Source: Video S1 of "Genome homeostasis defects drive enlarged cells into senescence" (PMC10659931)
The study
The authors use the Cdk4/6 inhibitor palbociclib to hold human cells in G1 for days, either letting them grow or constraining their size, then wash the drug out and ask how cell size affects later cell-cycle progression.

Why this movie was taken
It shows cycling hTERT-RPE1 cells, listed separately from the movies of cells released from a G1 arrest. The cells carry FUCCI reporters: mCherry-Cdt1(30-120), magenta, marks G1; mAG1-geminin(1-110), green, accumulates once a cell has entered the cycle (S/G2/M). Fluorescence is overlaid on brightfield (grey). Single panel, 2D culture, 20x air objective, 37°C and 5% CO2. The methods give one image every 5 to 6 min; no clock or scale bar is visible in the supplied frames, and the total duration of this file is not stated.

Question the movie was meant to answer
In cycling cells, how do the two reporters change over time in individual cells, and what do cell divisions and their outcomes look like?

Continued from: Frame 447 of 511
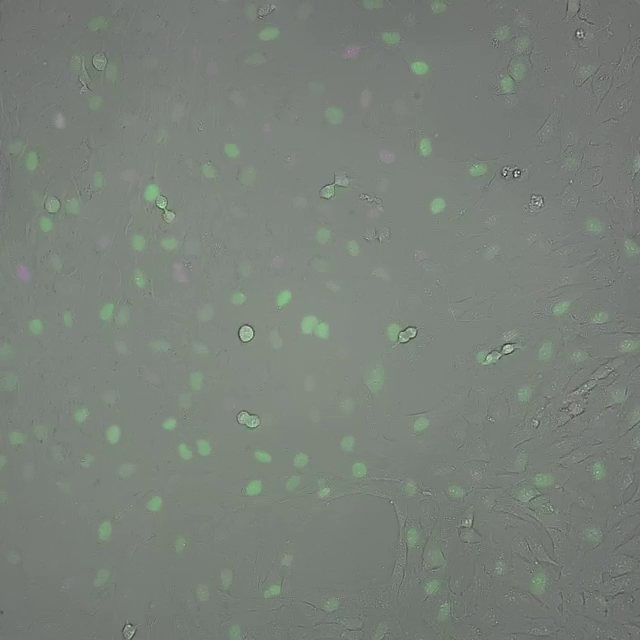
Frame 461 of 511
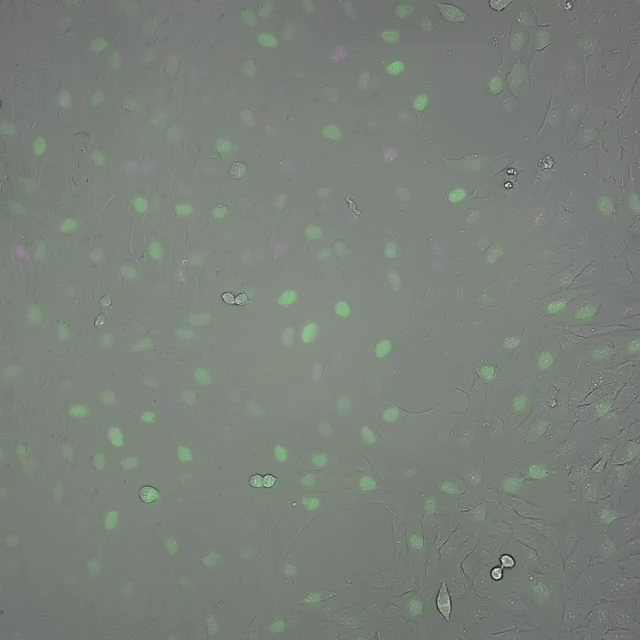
The cells keep dividing quickly, and one pair of bright neighbours now shows how far apart such cells can be. On the crowded side, the bright cell that stayed in interphase beside a dividing neighbour then spilled its geminin, compacted and split while still positive. It was a joined pair about 35 to 40 minutes after the neighbour was already joined, and pale 10 to 15 minutes later. A bright cell in a similar position near the centre remains in interphase, so lags vary. The two nuclei that had come into contact moved apart, confirming that they belonged to separate cells.

Full rounding seems not to last long in every cell. One cell with diffuse geminin was still angular, then was two pale, elongated bodies 10 to 15 minutes later. Another went from broad and flat, with diffuse geminin, to a cleaved pair in similar time, so its nuclear envelope had probably broken down well before it rounded.

Beside the gap, a spindle-shaped cell's daughters stretched along its former axis, again suggesting shape memory. The strongest Cdt1-positive cells still gain no geminin.

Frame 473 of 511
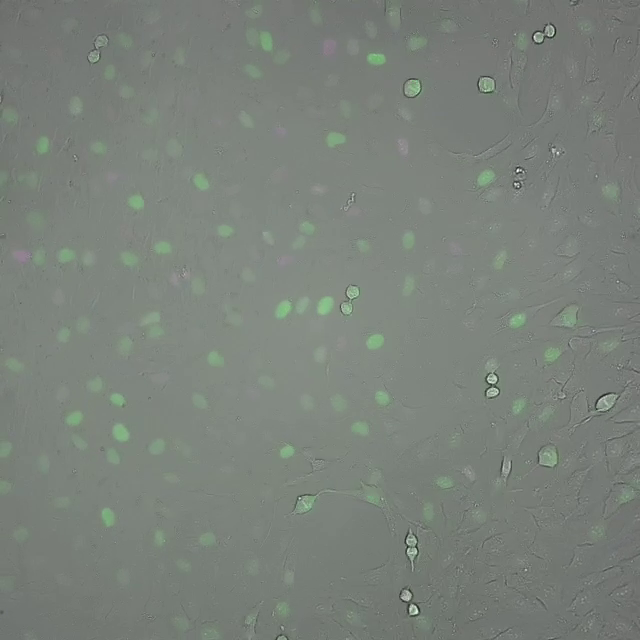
The cells are still dividing out of step, and one division shows that a cell can cleave while still anchored. On the sparser side, a spindle-shaped cell pinched in two along its long axis with tapered processes still extending from both ends. Lingering adhesions could orient the spindle and guide respreading, so the shape memory proposed earlier may rest partly on incomplete rounding. In the upper gap, an elongated cell did round, but still split lengthwise, and its daughters stretched along the same axis.

Near the centre, one of a group of bright cells spilled its geminin and became a pale joined pair about 20 to 25 minutes later, while two bright neighbours stayed in interphase. Nearby, two adjacent cells divided almost together and their daughters flattened, so synchrony between neighbours is occasional, not imposed.

Two geminin-positive cells have now rounded beside the upper gap, probably in mitosis. The strongest Cdt1-positive cells still gain no geminin, and the old refractile bodies remain unspread.

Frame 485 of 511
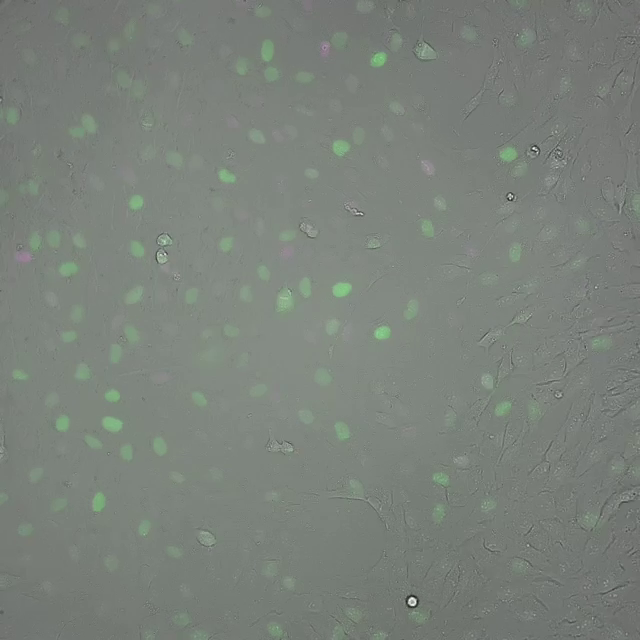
The cells keep dividing briskly, and one division shows anchorage and cleavage axis lining up directly. On the sparser side, a geminin-positive cell compacted while keeping its long tail attached. It formed a bar, probably the metaphase plate, then split along the tail's line 10 to 12 minutes later. Its daughters were pale and spreading along that line after another 10 to 12, so retained attachments are a plausible source of the shape memory.

Sister cells do not always respread together. In one pair below it, one daughter flattened at once while the other stayed round some 10 to 20 minutes longer. In the pair below the lower gap, one daughter remains round and strongly refractile after about an hour; delayed spreading, detachment or early death are all possible.

Near the centre, one bright cell spilled its geminin and showed a bar before fully rounding, while its brightest neighbour stays in interphase. The strongest Cdt1-positive cells still gain no geminin.

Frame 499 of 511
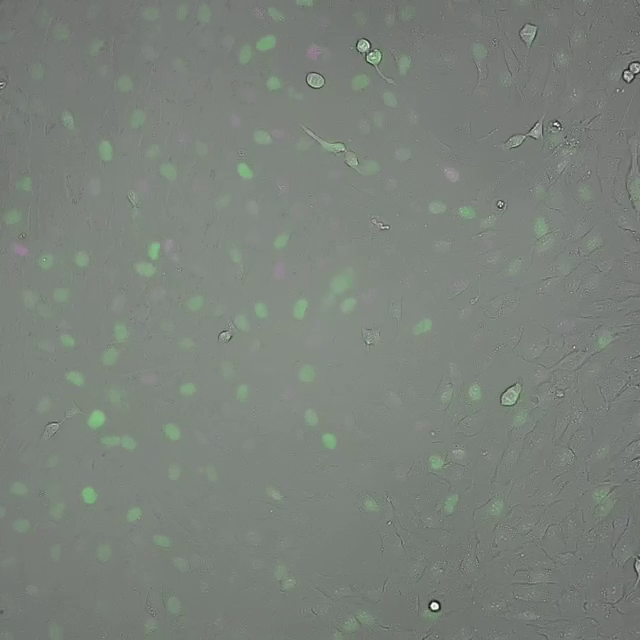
The cells are still in their run of mitoses, and several of the brightest have now finished or started division. Near the gap, three strongly geminin-positive cells released geminin from their nuclei within about 10 to 12 minutes of each other. All are separating about 25 to 40 minutes later, perhaps because they happened to reach late G2 together.

Two of them show anchored division clearly. One splits along its line of attachment with a long tail still drawn out, and another's daughters stretch along a common axis, joined by a bridge. In the third pair, the tailed daughter looks more geminin-positive than its round sister, though shape or focus could explain that.

Near the centre, one bright cell went from geminin release to a joined pair in about 25 to 30 minutes. Its brightest neighbour has only now released geminin, some 45 to 55 minutes after it did, further supporting late G2.

The unspread daughter below the lower gap is still round, and more refractile than at first, well over two hours after its birth, while its sister flattened within about half an hour. Detachment or death is now likelier than slow respreading. The strongest Cdt1-positive cells still gain no geminin.

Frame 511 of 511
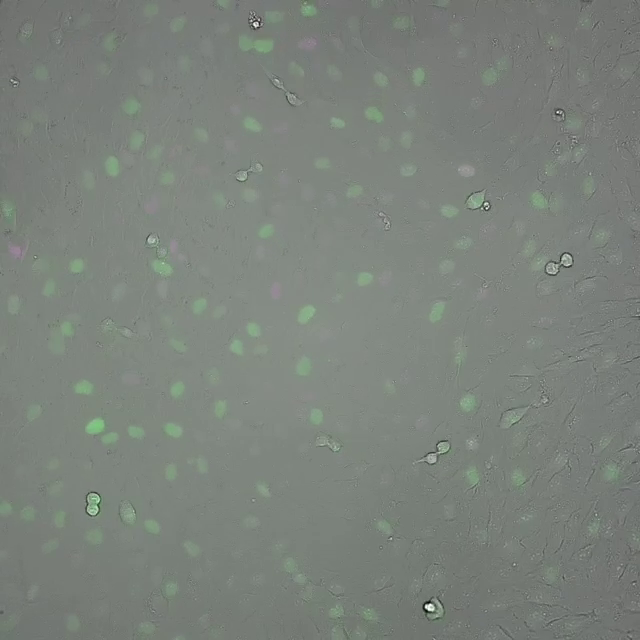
The cells are still dividing as the movie ends, though less often than earlier in this run, and several bright nuclei noted earlier have reached mitosis. The brightest neighbour near the centre compacted while fully positive and became a paler joined pair about 30 to 35 minutes after its geminin was released; the pair flattened within another 10 to 12, confirming late G2. Toward the upper gap, a similar cell went from release to paired daughters in about 20 to 25 minutes, and they were pale by the next 10 to 12. On the sparser side, one cell has just split with geminin still high, while the brightest nucleus nearby stays in interphase.

Tailed cells again divided along their attachments. Of two touching bright cells, only one divided.

Near the upper edge, a flat, granular cell with at most faint Cdt1 broke into blebs between two images and then condensed without respreading, the course expected of apoptosis. The unspread daughter, now more than three hours old, lies over a contracting cell, which may be entering mitosis beneath it; this daughter has probably detached or died.

The strongest Cdt1-positive cells never gained visible geminin while followed. Otherwise, most followed divisions gave two daughters that respread, though their timing varied between neighbours.

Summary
These RPE1 cells alternate two states set by ubiquitin ligases. APC/C-Cdh1 destroys geminin in G1; once it is switched off near S-phase entry, geminin accumulates until APC/C returns it to low levels around mitotic exit.

At 5 to 6 min per image, the movie spans roughly 43 to 51 h. Over it, sparse cells became a much denser population. Divisions are out of step in detail but come in two broad waves: frames 161 to 256 (from about 13 to 16 h) and frames 353 to 480 (from about 29 to 35 h), with a lull between in which geminin rose in many nuclei. The waves lie roughly 18 to 22 h apart, which could be one cell cycle, and the second held about twice as many divisions, as expected if most daughters of the first divided.

In followed divisions, geminin spread through the cell, consistent with nuclear envelope breakdown, and a joined pair usually formed 20 to 30 min later (up to about 40). In well-isolated, bright cells most of the signal was usually lost within 10 to 15 min of splitting. Most daughters flattened soon after. A few failed: both daughters of one slow mitosis died, and one late daughter never respread.

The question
The movie answers this partly. Geminin dynamics and division are clear: geminin rises slowly, stays high into mitosis and falls sharply around division (frames 67 to 131 and 359 to 511). One nucleus followed from first visible geminin to division took about 7 to 9 h (frames 180 to 269). The followed divisions gave two daughters that mostly respread. The exceptions matter: a cell that stayed round for 35 to 40 min before splitting (frames 24 to 31) gave daughters that blebbed about 5 and 6 to 7 h later (frames 84 and 103).

The Cdt1 half is weak. Few daughters became visibly Cdt1-positive, so G1 length and the G1/S switch cannot be read reliably, and dark nuclei are ambiguous. Cells released from a long G1 arrest start with clear Cdt1 signal in a companion movie, so brief G1 may simply not build up much reporter. I did not follow one cell securely from birth to its own division, so full cycle length remains an inference from the waves.

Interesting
1. Geminin clearance is not locked to cleavage: some pairs were pale soon after separating, others stayed bright (frames 425, 511). Two bright neighbours that split within about 5 min of each other differed: one lost about three quarters of its geminin within one image of splitting, the other about a fifth. Each was scaled to its own level, so reporter dose alone does not explain it; APC/C or cleavage timing may. Imaging geminin with a chromosome marker and cyclin B1 would separate these.

2. Tailed or spindle-shaped cells often split along their former axis, some while still anchored or tethered by fibres (frames 427 to 430, 473 to 511). Retained adhesions may orient the spindle and guide respreading, although spindles can align with a cell's long axis without adhesive cues [PMC7521479]. I am moderately sure of the pattern, but these were selected cells. Micropatterned lines, laser-cutting the tails, or integrin perturbation would test it.

3. Two strongly Cdt1-positive cells gained no visible geminin for nearly the whole movie, about 40 h or more, though one was out of view for four to five hours. The other began with both reporters and lost geminin over hours without rounding (frames 1 to 65), which suggests withdrawal from S or G2; damaged RPE cells can do this through p21 and APC/C-Cdh1 [PMC5418196]. A third, from about frame 259, has a two-lobed nucleus, perhaps after an abnormal division. Staining for p21, phospho-Rb, 53BP1 and EdU uptake, with DNA content, would test these ideas.

